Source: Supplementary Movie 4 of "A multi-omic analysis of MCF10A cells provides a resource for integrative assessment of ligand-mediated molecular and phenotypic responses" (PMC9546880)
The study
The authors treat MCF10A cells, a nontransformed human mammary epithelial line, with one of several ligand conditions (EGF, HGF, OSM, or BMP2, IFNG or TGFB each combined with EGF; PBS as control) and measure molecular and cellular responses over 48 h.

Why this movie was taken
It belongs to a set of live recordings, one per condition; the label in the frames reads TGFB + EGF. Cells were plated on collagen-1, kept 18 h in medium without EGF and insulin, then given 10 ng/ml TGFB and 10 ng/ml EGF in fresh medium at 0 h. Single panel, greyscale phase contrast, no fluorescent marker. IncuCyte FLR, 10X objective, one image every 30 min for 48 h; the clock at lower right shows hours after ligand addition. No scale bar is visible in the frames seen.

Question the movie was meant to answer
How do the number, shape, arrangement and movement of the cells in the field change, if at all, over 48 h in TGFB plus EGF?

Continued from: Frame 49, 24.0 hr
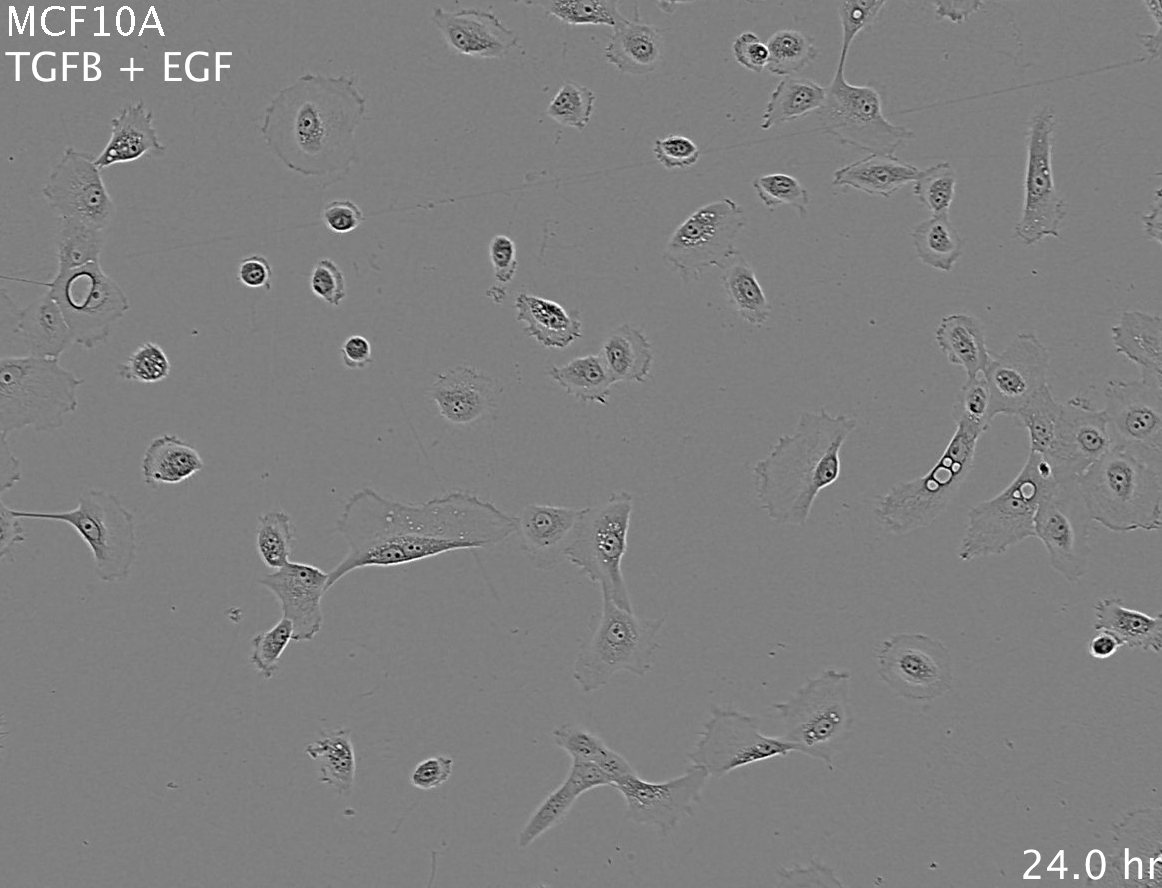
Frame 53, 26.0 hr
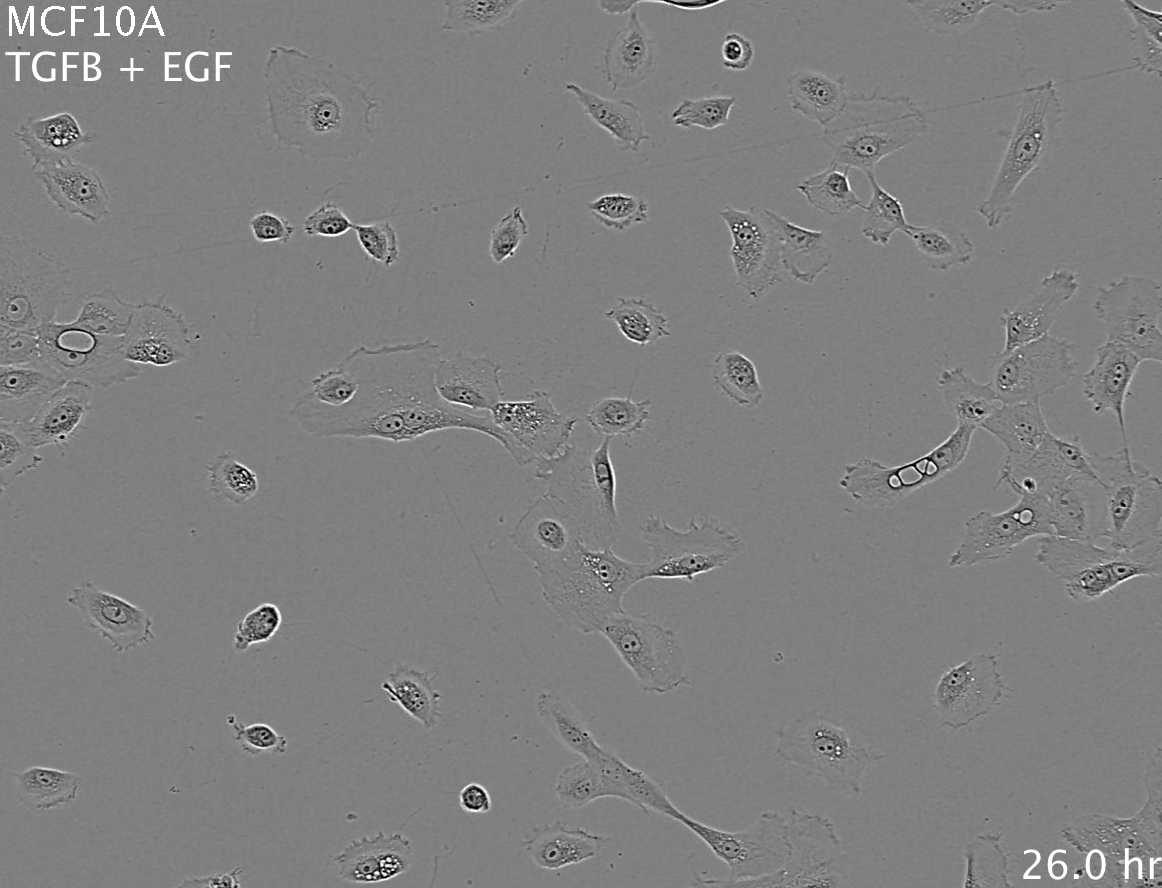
The binucleate cell is driving much of the rearrangement by crawling lamella-first into its neighbours. It has left the lower trio by 24.5 h, picks up another cell at its rear by 25 h, and has shed it by 26 h. Its right-hand tail also slips from the group below and is re-formed against a granular cell, so contacts break and form at both ends within two hours. A small round cell in its path stays round until 25 h, then flattens at 25.5 h as the lamella reaches it. It was therefore viable and poorly spread; the contact may have helped it spread, though one coincidence cannot show that.

Division continues: a granular cell near the left edge rounds up at 24.5 h, is a linked doublet at 25 h, and its daughters have respread and apparently joined the left-edge cluster by 26 h. Granules persist in at least one daughter, so they did not block mitosis.

The left-edge oval looks jagged at 25.5 h but smooth again at 26 h, and stays against the nucleus of one cell throughout, which favours a vacuole over an enclosed gap.

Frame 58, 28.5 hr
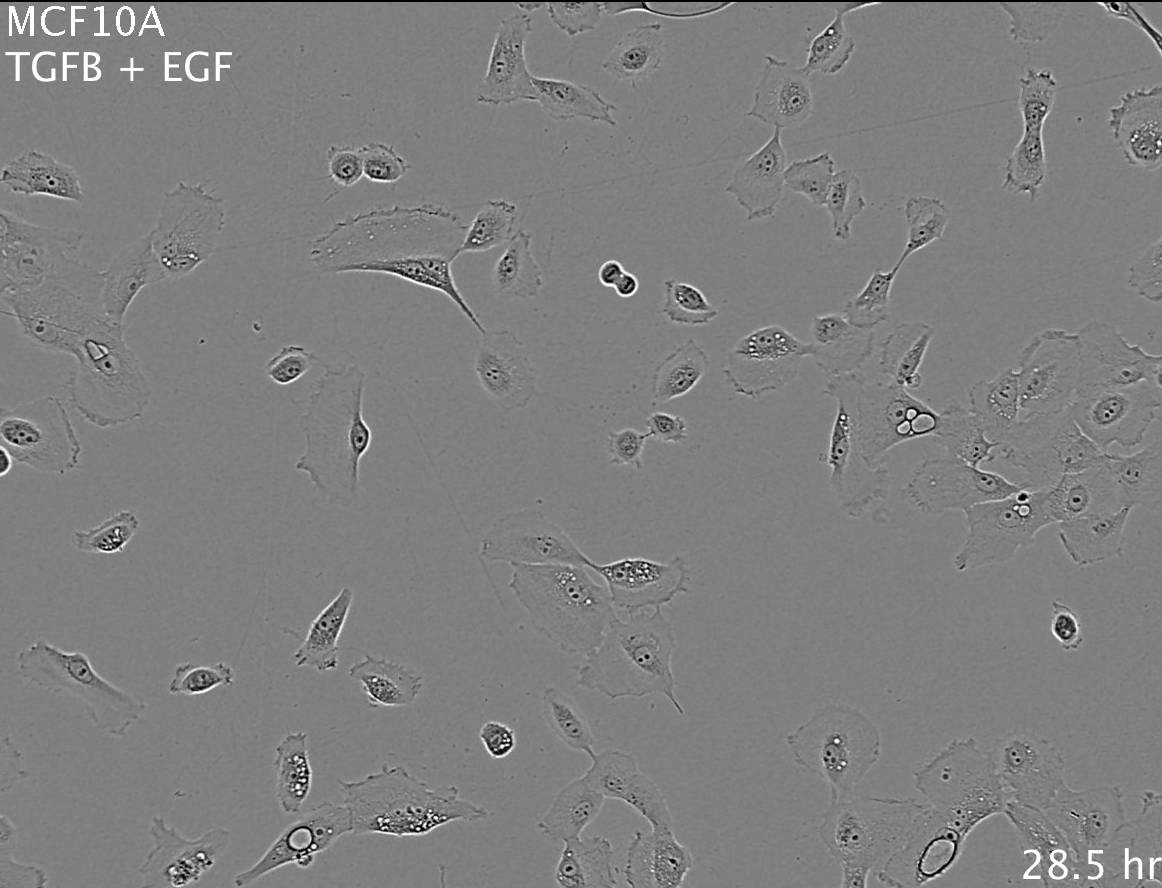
Division now runs through several cell shapes, and a long-standing rod proves able to enter mitosis. The long rod near the upper right rounds up between 27 and 27.5 h, is a doublet at 28 h and two linked, respread cells by 28.5 h. In mid-field, two other cells round up by 28 h; by 28.5 h one is a tight doublet and the other a pair of small, linked daughters. Elongation therefore does not mark arrest, and TGFB's cytostatic effect remains incomplete.

The binucleate cell crawls away from the group below, lamella first, with both nuclei together at its rear. It loses a neighbour at 28 h but keeps a tail on another. A cell from that group breaks free into its own fan, so scattering continues.

Meanwhile, flat cells at the right edge form a larger, more continuous sheet that takes in the vacuolated cell, so cohesion is still possible. The left-edge oval shrinks from 27 h to a narrow slit by 28.5 h, still beside the nucleus of the same cell; a vacuole losing volume or being squeezed fits this better than a gap between cells.

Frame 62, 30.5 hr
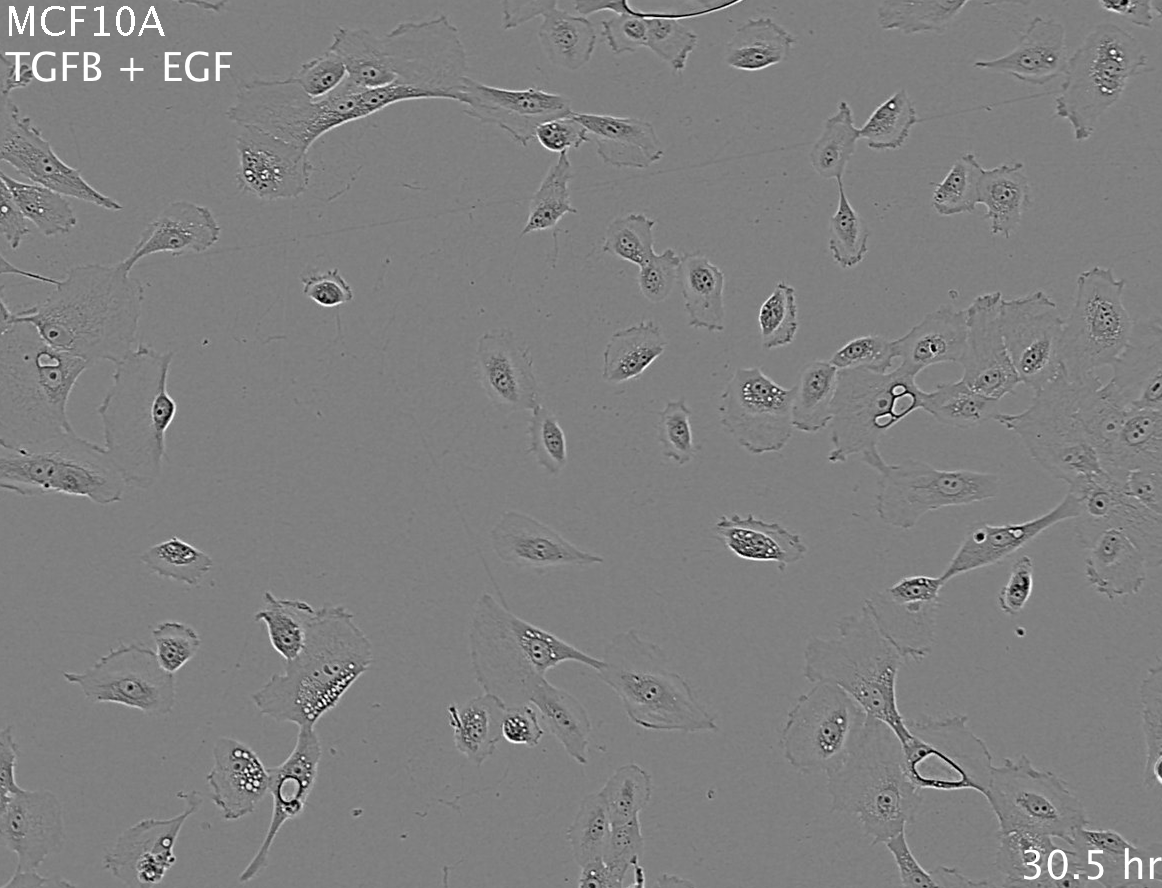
The cells remain fast and reversible in their contacts, and newborn cells part at different speeds. One mid-field daughter pair stretches on a bridge and separates by 30 h; the other spreads by 29 h and is still joined at 30.5 h. Near the top, a cell rounds at 29 h and has probably become the linked pair there now.

The binucleate cell drops its tail by 29 h, and its lamella reaches the small pair ahead. By 30.5 h their two nuclei sit within its broad flat margin, probably by overlap or close apposition. Its concave rear arc, strung between neighbours, suggests actomyosin tension.

The lower four-cell group disperses, its granular member leaving by 29.5 h, while a vacuolated cell is drawn from the right-edge sheet into a spindle, so sheet membership is not fixed.

The left-edge slit opens again into a small oval that travels with its cell and stays pressed to the nucleus, strongly favouring a vacuole. The large lower-right one stretches from oval to angular, probably under traction, and could still be a gap.

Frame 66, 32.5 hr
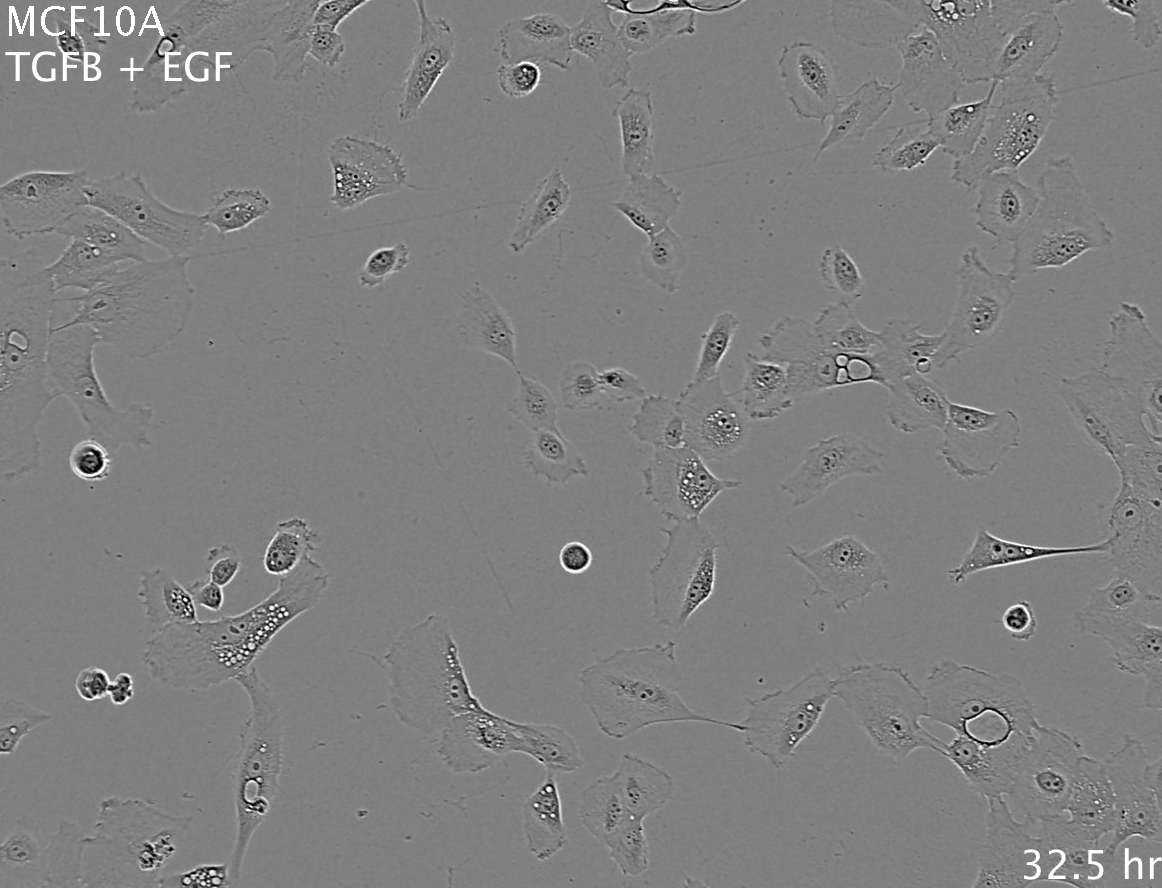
Several cells divide within two hours, and mitotic rounding and cytokinesis can be faster than the half-hour sampling. In mid-field, the upper cell of a joined pair is round at 31.5 h and two linked cells by 32 h, leaving a three-cell chain. A granular neighbour is still spread at 31.5 h, a bright doublet at 32 h and a respreading pair at 32.5 h. Another small cell divides against the lower-left granular cell. With so many more cells present, this need not mean that each divides more often. Two spread cells have newly rounded by 32.5 h, probably entering mitosis; a lower-left rounded cell becomes an uneven, lobed doublet, so blebbing division or death is possible.

Rounding alone is not division: a small cell beside the right-edge sheet is round, flattens at 32 h and rounds again, suggesting weak adhesion.

Elsewhere, two vacuolated mid-field cells meet by 31.5 h and gather neighbours into a cluster, still together at 32.5 h, while the binucleate cell's arc breaks up as its group moves toward the upper edge. The lower-right oval rounds again, probably as traction relaxes.

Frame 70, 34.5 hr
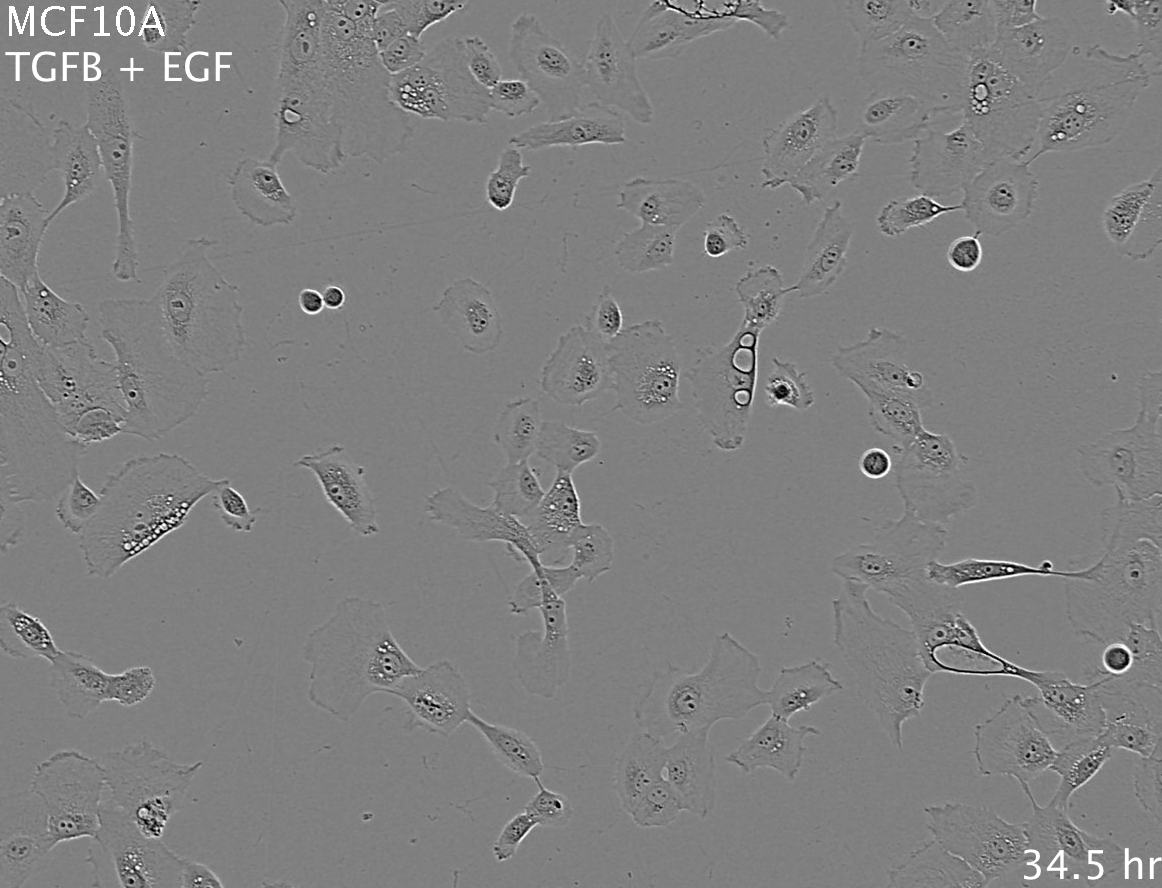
The cells keep dividing, with mitosis running at different speeds. A lower-field cell is spread at 33 h, round at 33.5 h and two linked, spread daughters by 34 h; a neighbour's tether still reaches toward it while it is round. Upper left, another cell draws in slowly: it is compact but keeps a ruffled skirt at 33 and 33.5 h, is a sphere only at 34 h and is a doublet by 34.5 h, so its retraction took longer than its mitosis. A granular chain cell also divides, and three more cells have rounded by 34.5 h. The uneven lower-left doublet respreads as two linked cells, so it was a division, not death.

The vacuolated mid-field cells part by 34 h. The cell with the largest vacuoles elongates, and they line up along its smooth, probably tensed edge. A neighbour rounds beneath it at 34 h and is a ruffled cell with a dense core by 34.5 h; whether it cleaved is not yet clear.

The lower-right oval is pulled into a long teardrop, showing traction but not settling vacuole versus gap.

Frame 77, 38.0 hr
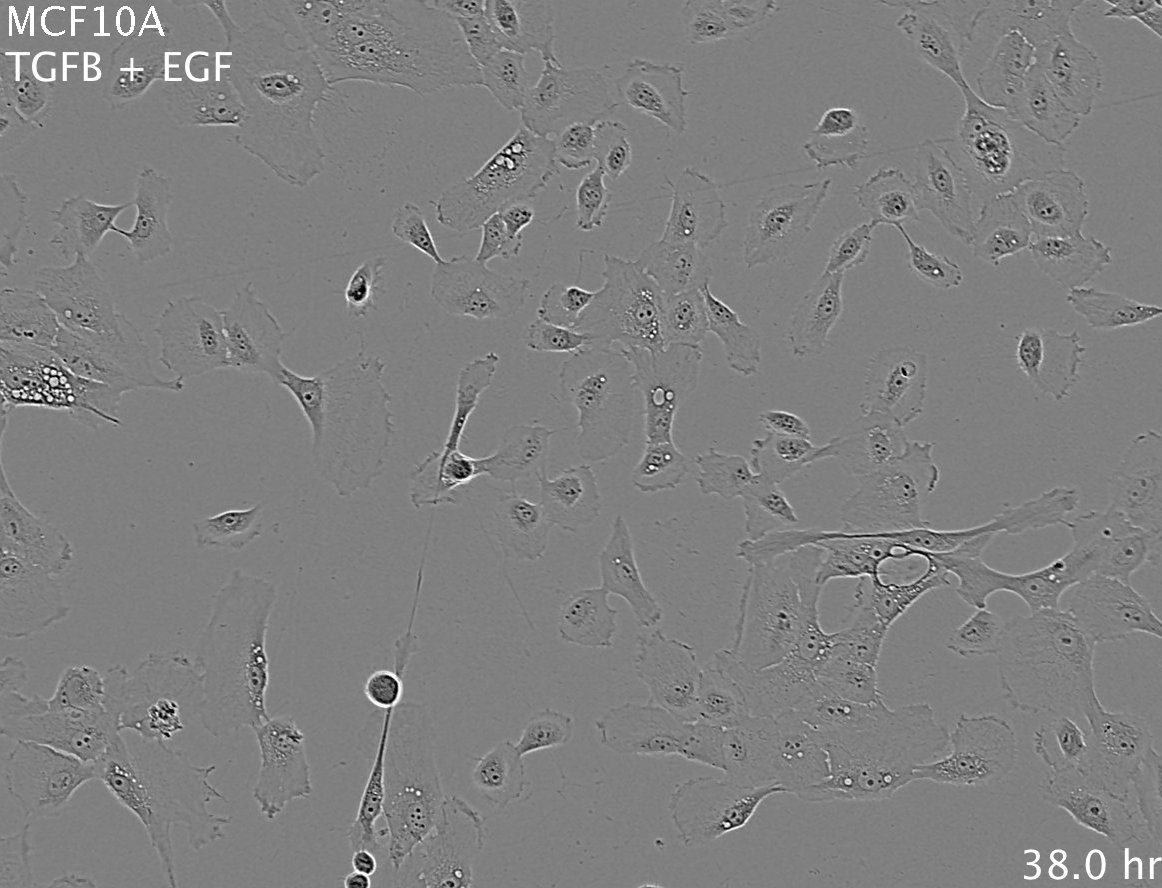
Division continues, and large vacuoles do not stop a cell from rounding up or regaining adhesion. All three cells round at 34.5 h are doublets or linked cells by 35 h, and the ruffled, dense-cored cell is two linked cells too. Further round cells upper left and in the lower field are doublets at 37.5 h and spread, joined cells by 38 h. The mid-field cell with large vacuoles retracts at 35 h, is a sphere at 36 h, lobed at 36.5 h and respreading at 37 h; by 38 h it is a dumbbell with a nucleus at each end, so it probably divided.

Upper right, another vacuolated cell may have failed to: it is a sphere at 36.5 h and an uneven doublet at 37 h, then one granular mass from 37.5 h, as if cleavage regressed, though overlapping daughters are possible.

In the lower-centre chain, cells are stretched onto a long thread; one rounds along it by 38 h with tethers still attached, probably entering mitosis.

At lower right, more cells join into a network beneath a long, taut spindle. The oval rounds again. A true gap beside it lacks its sharp, bright rim, so the oval more likely lies within one cell. A heavily vacuolated cell joins the left-edge cluster.

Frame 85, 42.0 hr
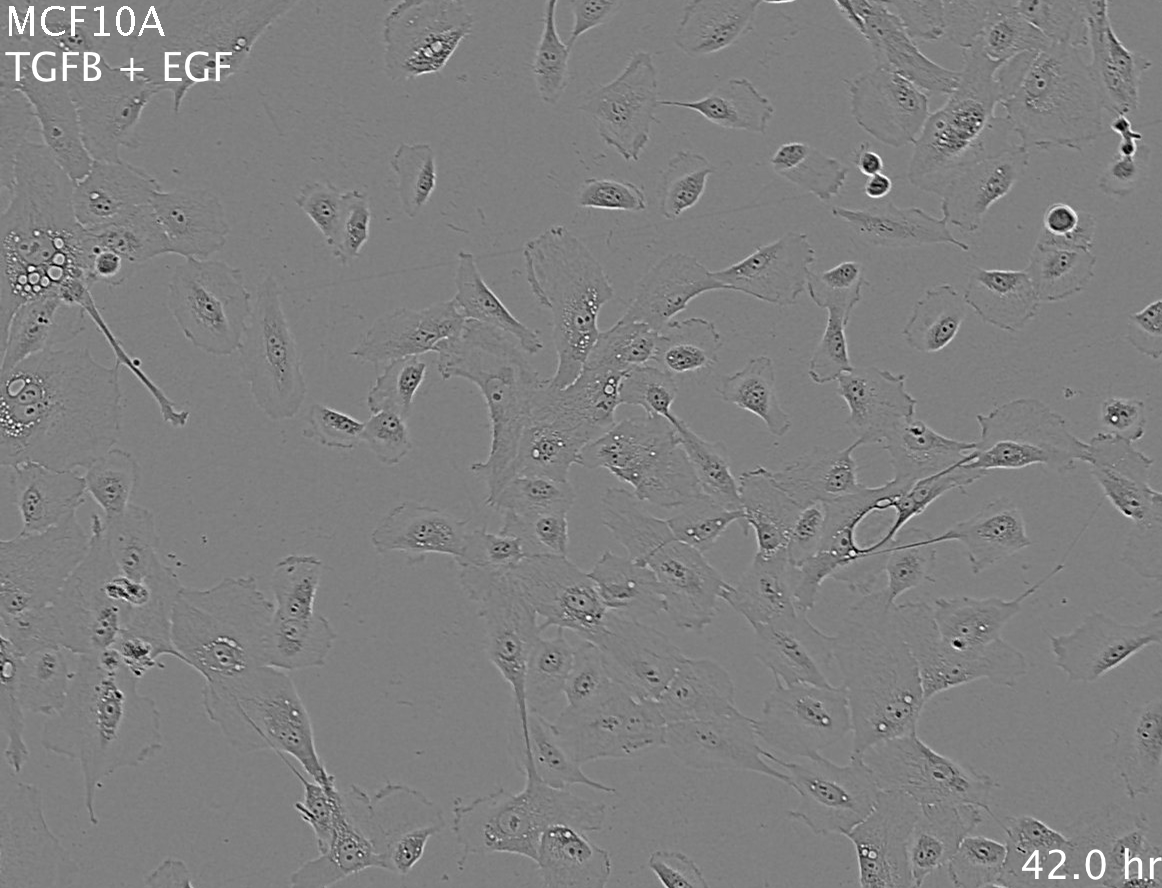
The cells now link into a larger, looser sheet as density rises: the mid-field and lower-right groups join across collagen that was open at 38 h. Flat cells meet broadly, but stretched bridges and gaps remain, so cohesion is regained without a compact island forming.

Division feeds this. The round cell on the thread is a doublet at 39.5 h and respreads by 40 h, confirming mitosis under tether. An upper-right cell, round at 39.5 h, is a spread pair by 40 h, and its daughters have drawn apart by 42 h. Another is round at 41.5 h and a doublet at 42 h.

The vacuolated dumbbell has come apart by 38.5 h: one half keeps the large vacuoles, while the other is apparently a separate spindle with a nucleus and two small vacuoles. Vacuoles were therefore probably shared unequally at division, not a bar to it.

Bright, irregular bodies in the lower-left cluster suggest blebbing or death; beaded bodies upper right could be either.

The oval narrows by 39.5 h, reopens, then tilts with its bordering spindle, consistent with shifting tension in the cells around it.

